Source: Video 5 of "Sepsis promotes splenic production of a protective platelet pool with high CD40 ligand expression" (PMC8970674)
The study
The authors give mice sepsis by intraperitoneal injection of cecal slurry (gut bacteria) and ask where megakaryocytes, the large cells that release platelets, mature and make platelets, and which signals control this.

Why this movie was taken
It tests the cytokine IL-3. It is two-photon intravital imaging of skull (calvarium) bone marrow in living, anaesthetised Pf4-mTmG mice, 5 days after cecal slurry. Mice received daily control antibody (anti-HRP) or IL-3-neutralising antibody. Green (GFP) marks megakaryocytes and platelets; red (tdTomato) marks other cells. Z-stacks cover 10 µm in depth; a Gaussian filter was applied. The film opens with a single full-size field, apparently the control, and ends with the two treatments side by side: control left, anti-IL-3 right. The authors' white arrowheads mark cells they call platelet-producing. Scale bar 30 µm. Printed clocks (h:min:s) run from 0 to about 29-30 min and may restart between clips.

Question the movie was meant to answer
Does blocking IL-3 affect megakaryocytes and their platelet release in the bone marrow of septic mice, and if so how?

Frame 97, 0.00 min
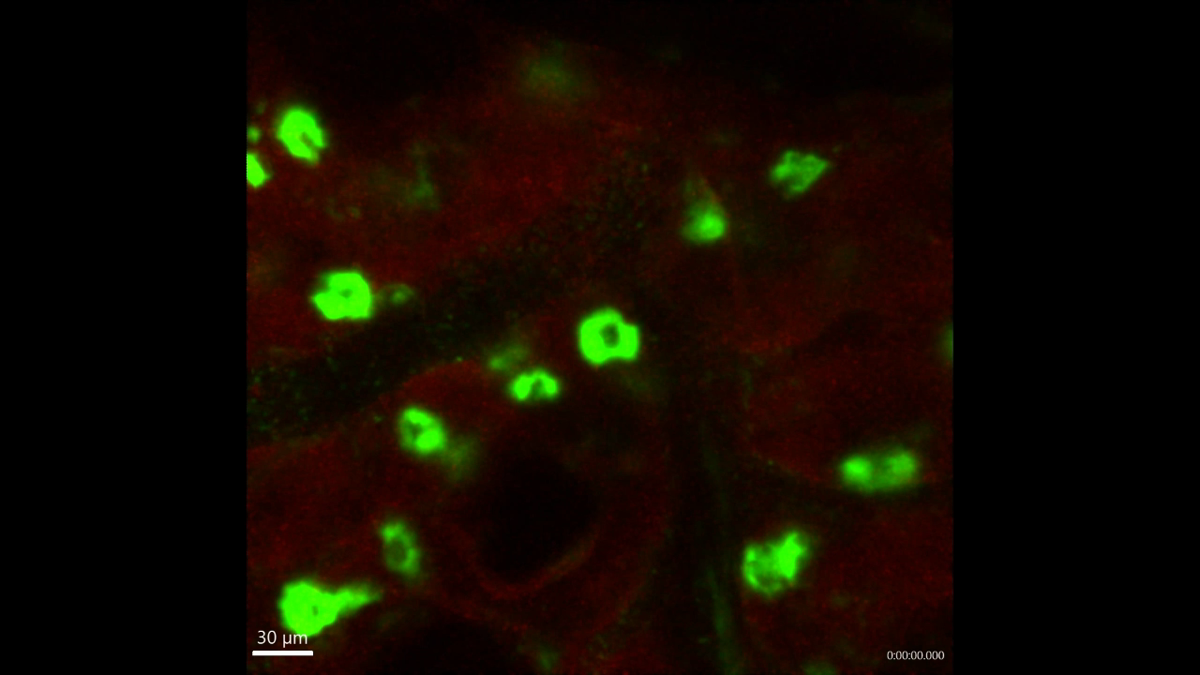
Megakaryocytes mature in the marrow beside thin-walled sinusoids, building up a large internal membrane store that they later push out as proplatelets or thicker protrusions, which the bloodstream breaks into platelets. In Pf4-mTmG mice, Pf4-driven Cre switches this lineage from tdTomato to membrane-targeted GFP, so the bright cytoplasm largely reports that membrane store, while the dark centres are probably the lobed nuclei. The experiment asks whether IL-3, a cytokine known from other work to act on blood progenitors and to rise in sepsis, shapes this process five days after gut bacteria enter the peritoneum.

In this anti-HRP control animal, named by the opening card, about a dozen megakaryocytes, many 20-30 µm across, sit scattered among tdTomato-positive marrow cells. Several lie along a dark channel roughly 40 µm wide, probably a sinusoid, since tiny GFP specks the size of circulating platelets fill its lumen. Most cells are compact and rounded or lobed, as expected of resting or still-maturing cells. Three sites are candidates for platelet production: a thick, tapering process about 20 µm long on one cell, a fainter looped extension about 20 µm long with a bead-like swelling on a cell at the sinusoid's edge, and faint GFP streaks in a narrower channel beside a lobed cell. A single frame cannot separate growth from fixed shape, and IL-3's role needs the anti-IL-3 comparison.

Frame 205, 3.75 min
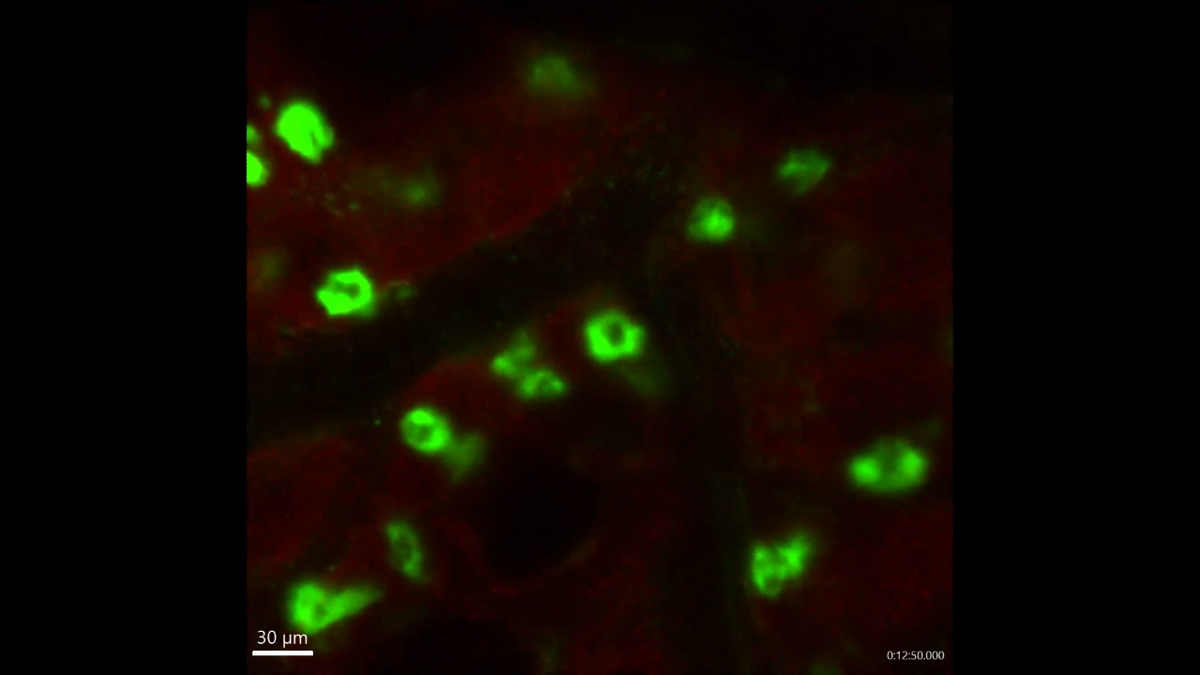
One control megakaryocyte briefly shows the fine strands expected of proplatelet formation. Between about 4 and 6 minutes on the printed clock, thin GFP-positive strands loop around the channel-facing side of the lobed cell and run along the narrow channel beside it; by 12:50 only faint parallel streaks remain. They could be the cell's own proplatelets drawn along by flow, or platelet-rich strands from outside the slice passing it, and no separated piece can be traced.

The other megakaryocytes hold their positions. The looped extension at the sinusoid's edge keeps its length of about 20 µm while its bead fades, and the cell with the thick process neither advances nor shortens once a drift of about 2 µm is allowed for, so it looks more like a stable protrusion or a paused extension than active growth.

Near the vessel wall, one member of a megakaryocyte pair gradually brightens while its partner changes outline. Because most other cells dim and fine detail softens across the field, a slow focal shift is likelier than membrane movement. The same shift may explain the fading bead and fainter luminal specks, so they cannot report falling platelet numbers.

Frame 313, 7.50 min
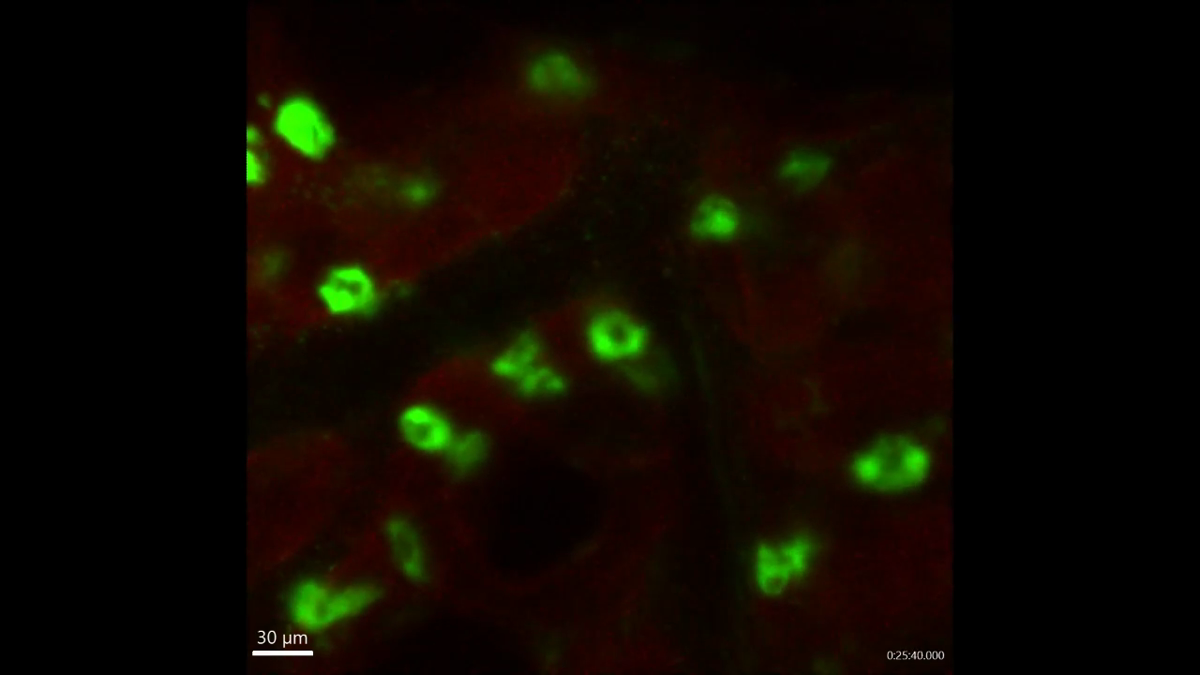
The control megakaryocytes stay in a holding state through 25:40 on the printed clock: none visibly extends a new process, sheds a fragment or leaves its site beside the sinusoid. The cell with the thick process keeps almost the same length and taper throughout. Two intervals without growth now favour a stable protrusion over a proplatelet being actively drawn out, although a long pause remains possible. The looped extension of the other cell stays in place and dims further, as do many neighbouring cells.

The circulation gives the only small events. A platelet-sized GFP speck has sat at the sinusoid's edge beside a ring-shaped megakaryocyte since the recording began and disappears only after about 20 minutes. It was probably a platelet adhering to the endothelium that detached, though loss of focus could also explain it, and nothing links it to that cell. Other specks come and go in the lumen, as expected of platelets carried by flow. Along the narrow channel by the lobed cell a thin GFP line persists faintly, without the looping strands seen there earlier, perhaps platelets in a branch vessel or the remains of a proplatelet.

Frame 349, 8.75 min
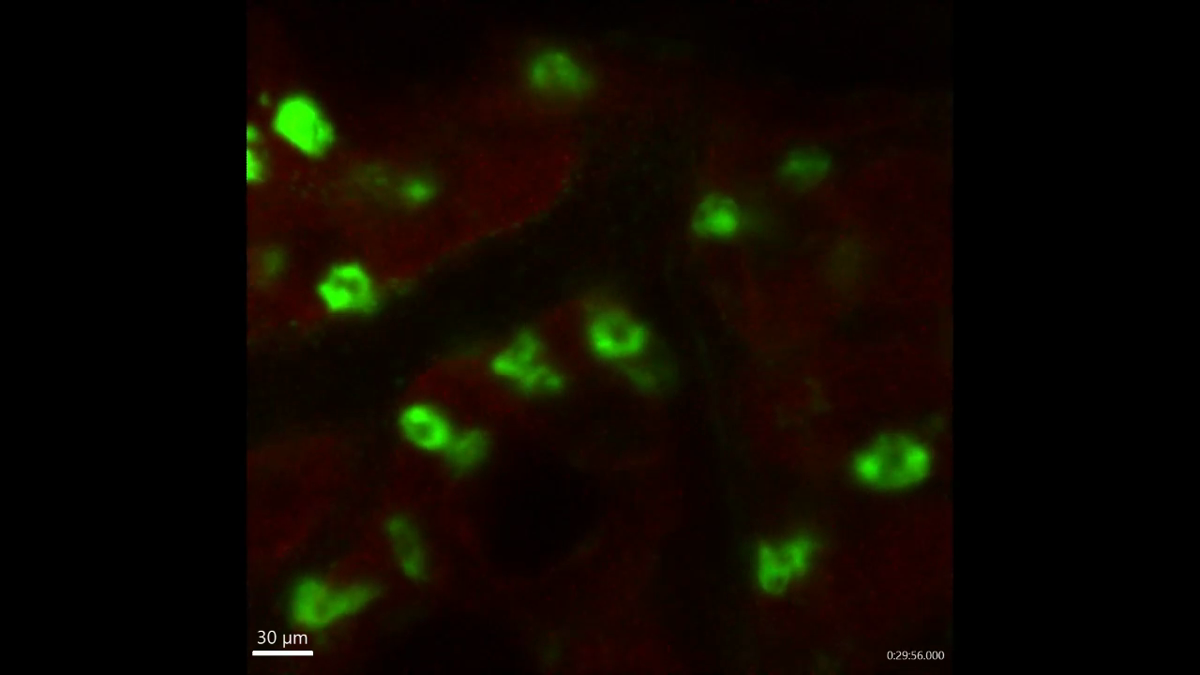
The megakaryocytes in view stay quiet to the end of this half-hour record (29:56 on the printed clock): none visibly extends a new process, breaks up or leaves its place beside the sinusoid. The cell with the thick process keeps its length and taper, so a stable protrusion is now the better reading over the whole half hour. Rings and lobes also persist in the other cells, which fits intact cells still holding their membrane store.

The bloodstream carries the only new material. At 26:36 a curved GFP-positive piece, roughly 15-20 µm long and so larger than a platelet, lies in the sinusoid lumen for a single time point. It could be a proplatelet fragment passing from upstream, although movement during the scan may have stretched it. Platelet-sized specks become briefly more numerous in the upper sinusoid at 27:05 and are mostly gone in the next frame. No megakaryocyte in view changes shape to suggest a local source for either. The faint line in the adjoining channel weakens a little more.

For the control, visible release within this thin slice is therefore rare, but fragments reach its vessels. This cannot yet reveal IL-3's role.

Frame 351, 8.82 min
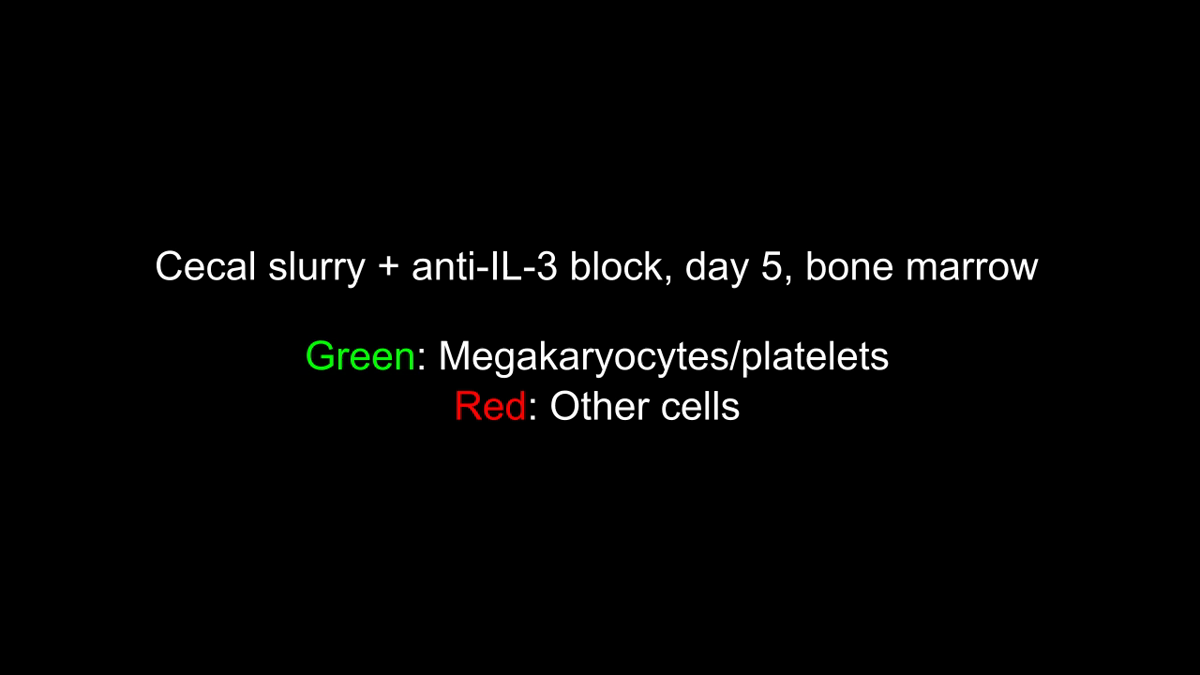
The marrow is not shown in this frame: a title card ends the control recording and announces septic marrow at day 5 under IL-3 blockade. The next field comes from a differently treated animal, so differences in cell position or number will not be changes over time.

The antibody should trap IL-3 before it reaches its receptor on target cells. In other work, IL-3 signals partly through JAK2-STAT5 to support the survival and division of blood progenitors, including those of megakaryocytes. Because blockade was daily, it had days to alter megakaryocyte supply and maturation, which could appear as fewer or smaller cells. If IL-3 also affects release, process extension or shedding might differ. Thrombopoietin, the lineage's main growth factor, could mask either effect.

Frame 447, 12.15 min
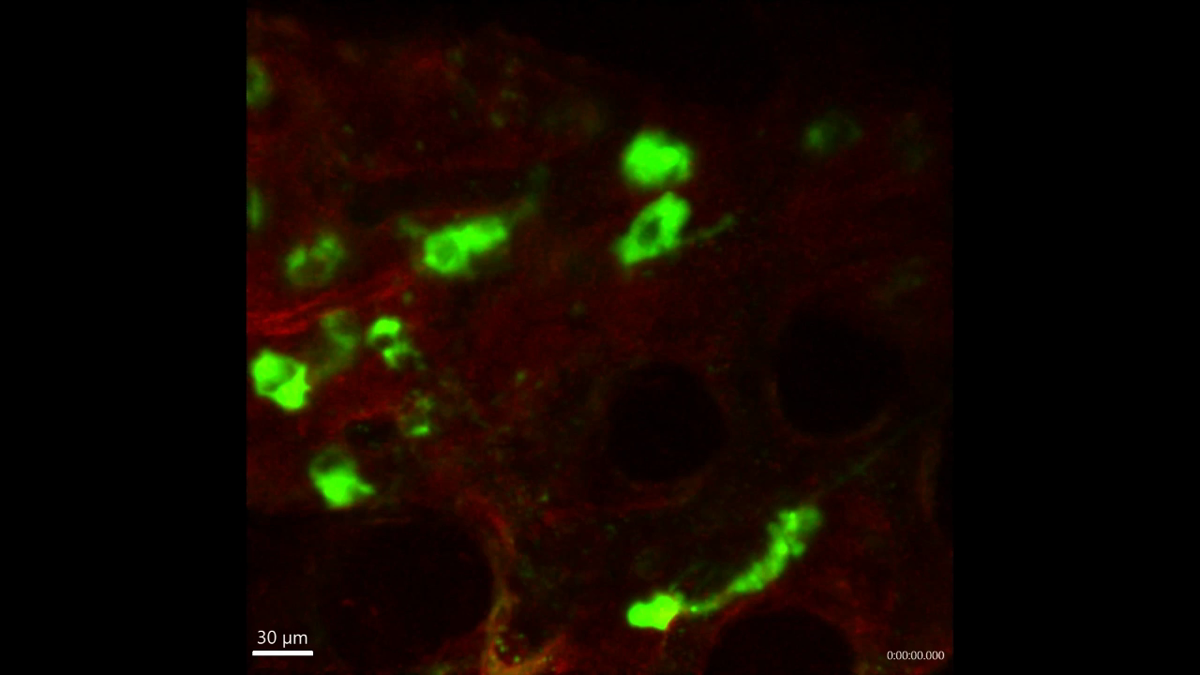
The marrow under IL-3 blockade still holds megakaryocytes, about a dozen GFP-positive cells or parts of cells, roughly as many as in the control field. One slice from each mouse cannot measure supply, but this view gives no hint that losing IL-3 emptied the compartment.

Several cells have elongated. The most striking structure spans about 110 µm: a compact body joined by a thin neck, 3-4 µm wide, to a lumpy segment about 13 µm thick, with a fainter strand beyond. The segment is far thicker than a proplatelet shaft and fits the large protrusions by which most mouse megakaryocytes enter sinusoids, driven by internal membrane fusing with the surface rather than by sliding microtubule bundles [PMC6211653]. Two neighbouring cells in contact remain possible. Fine strands already lean out from the compact body, alongside the segment. Two other megakaryocytes carry thin processes about 25 µm long, and two small, patchy cells may be partial sections or cells breaking up.

These shapes make release plausible despite blockade, but this is the clip's first time point (0:00), so growth or shedding must still be shown. The dark, rimmed spaces, roughly 60 µm wide, may be vessels or fat cells, so entry into blood is unproven.

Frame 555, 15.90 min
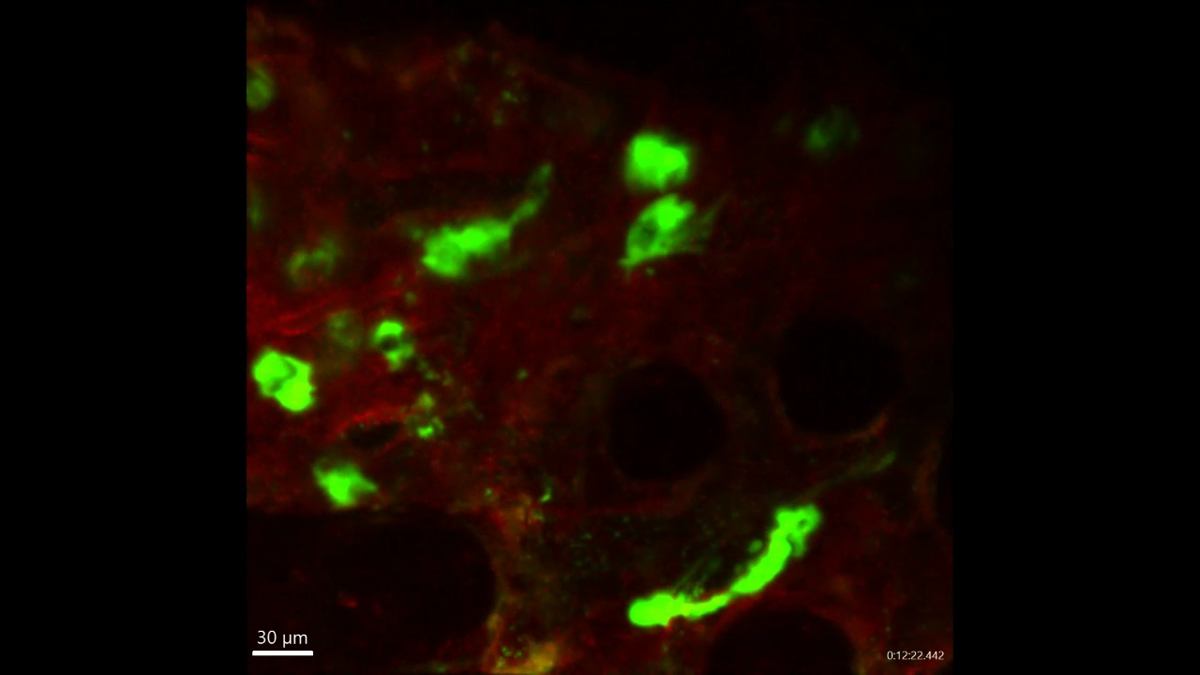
Under IL-3 blockade, at least one megakaryocyte is now probably making proplatelets. The fine strands leaning from the compact body of the long structure were present at the start, and one of them lengthens: its bulb-shaped tip travels away from the body at about 9 µm per minute, passes 40-50 µm by 6:05 and reaches roughly 75 µm by 8:45, still joined by a thin stalk. By 9:07 the stalk is broken up and the tip has faded, while short strands remain. It may have been released, though leaving the thin imaged slice would look the same. The shared direction of the strands and the scattered platelet-sized specks alongside suggest a sinusoid, where flow would align them. By about 10-11 minutes a rounded bud follows on the same side, beside the middle of the thick segment.

The thick segment does not advance at either end, but its neck fills from about 4 to 7 µm wide, favouring one continuous cell or membrane flowing into the neck; a focal shift could contribute. Elsewhere, one cell's process becomes thicker and brighter. The ring-shaped cell's thin process bends and swings toward the direction of its long axis, lengthens from about 27 to 40 µm by 8:15, then is replaced by a short fringe. Lengthening this clear was not seen in the control, so blockade does not abolish it here.

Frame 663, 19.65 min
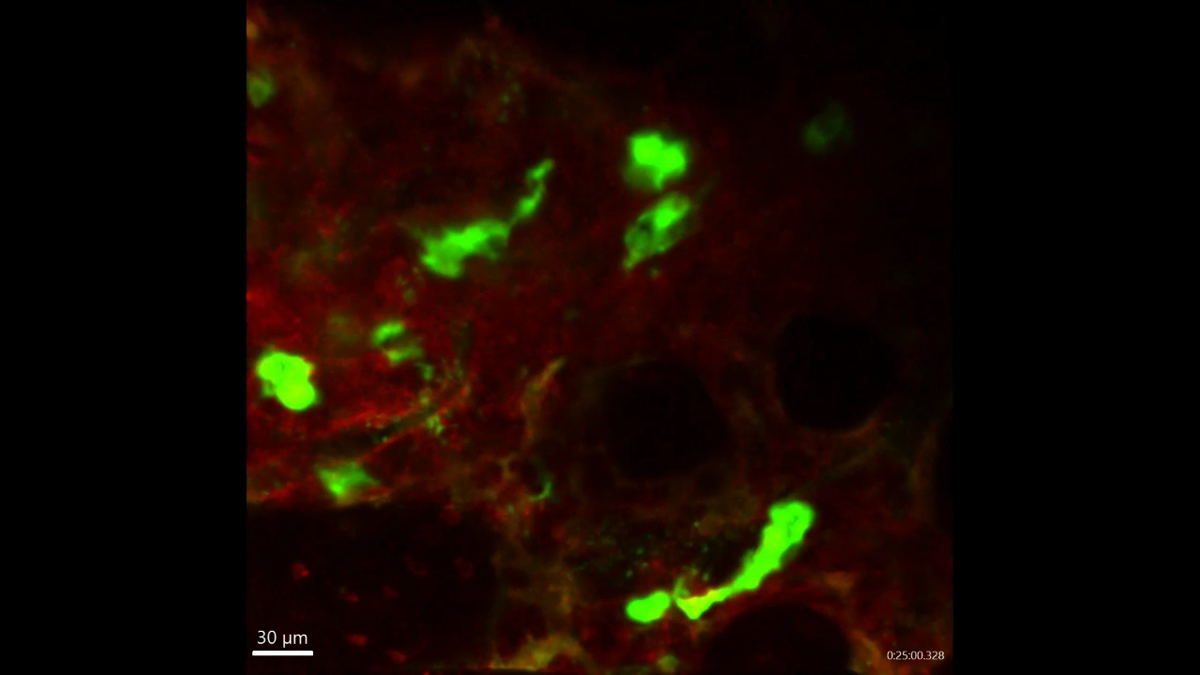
The megakaryocyte material in the long structure under IL-3 blockade now moves outward in pieces, the clearest sign of probable release so far. The rounded bud beside the thick segment, about 10 µm across, separates visibly by 16:29, moves past the segment's far end at roughly 4-7 µm per minute, and fades by about 20:20. Behind it, from about 17:00, an elongated swelling, 11 by 5 µm, rides a fine strand that still leads back toward the compact body. It creeps about 1 µm per minute until 20 minutes, then faster, and fades near the segment's tip at about 23:30. Two pieces following the same path in the same direction fit bulb-ended proplatelets extending along flow and perhaps being shed. tdTomato-positive structures coming into view after about 21:30 show a focal shift that could hide the second piece instead.

A notch appears from about 14:20 at the edge of the compact body, not in the neck that filled earlier, and deepens to a narrow cleft by 25:00. Either the structure is severing there or two touching cells are parting, so the filled neck no longer favours one continuous cell.

Another megakaryocyte's process becomes beaded and brighter without lengthening, as proplatelets often do. The ring-shaped cell's fringe thins to a transient faint strand, then fades. Probable release under blockade suggests it does not strictly need IL-3, but neutralisation may be incomplete.

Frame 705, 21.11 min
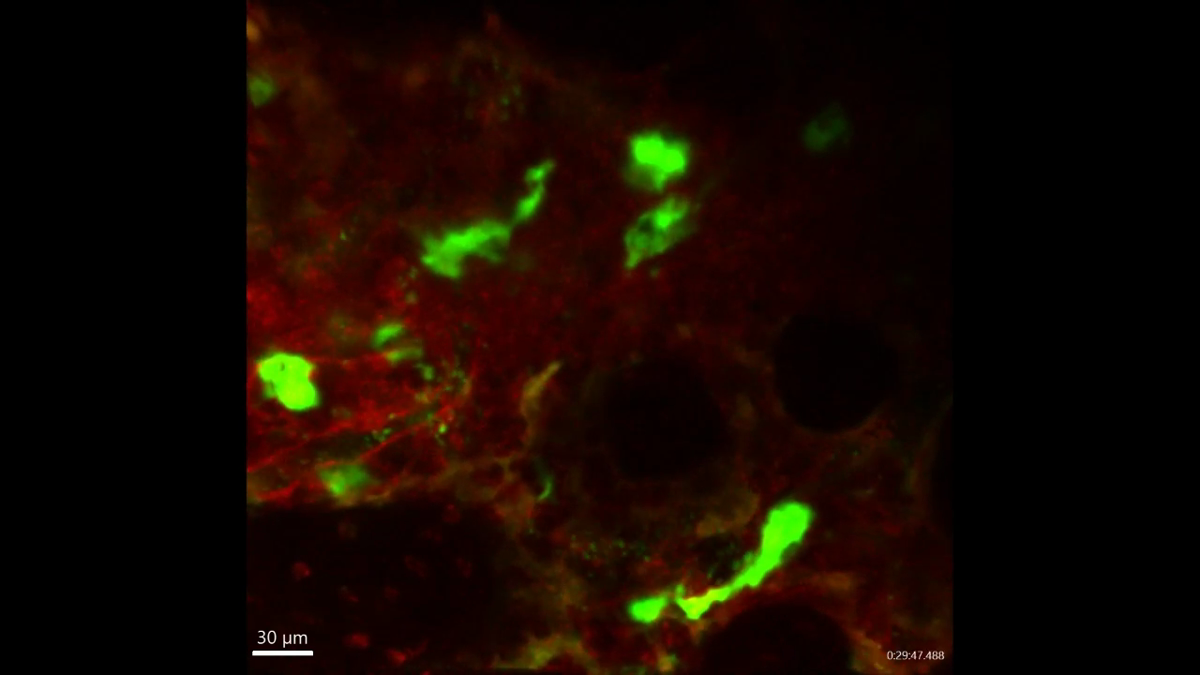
The megakaryocytes under IL-3 blockade return to a quiet phase in the last five minutes, with no new process or bulb-ended strand appearing by 29:47 (printed clock). In the long structure, the cleft between body and segment deepens slightly but some GFP still bridges it, and the pieces that moved away do not reappear. The body looks smaller and more tapered at the end, but other cells dim too, so a focal shift could explain this. The other cell's beaded process keeps its length and narrow base, consistent with a paused proplatelet.

Platelet-sized GFP specks persist around a narrow channel bordered by tdTomato-positive walls, probably a small vessel, and a few brighter ones appear inside it near the end. Slow or adherent platelets could explain them. The small two-part megakaryocyte nearby dims without visibly shedding, so it cannot be named as their source.

The half hour under blockade therefore contains one active cell or cell pair, which sent out bulb-ended pieces and then stopped. That burst-and-pause pattern matches earlier intravital work, in which protrusions into sinusoids extend and retract over minutes [PMC6211653].

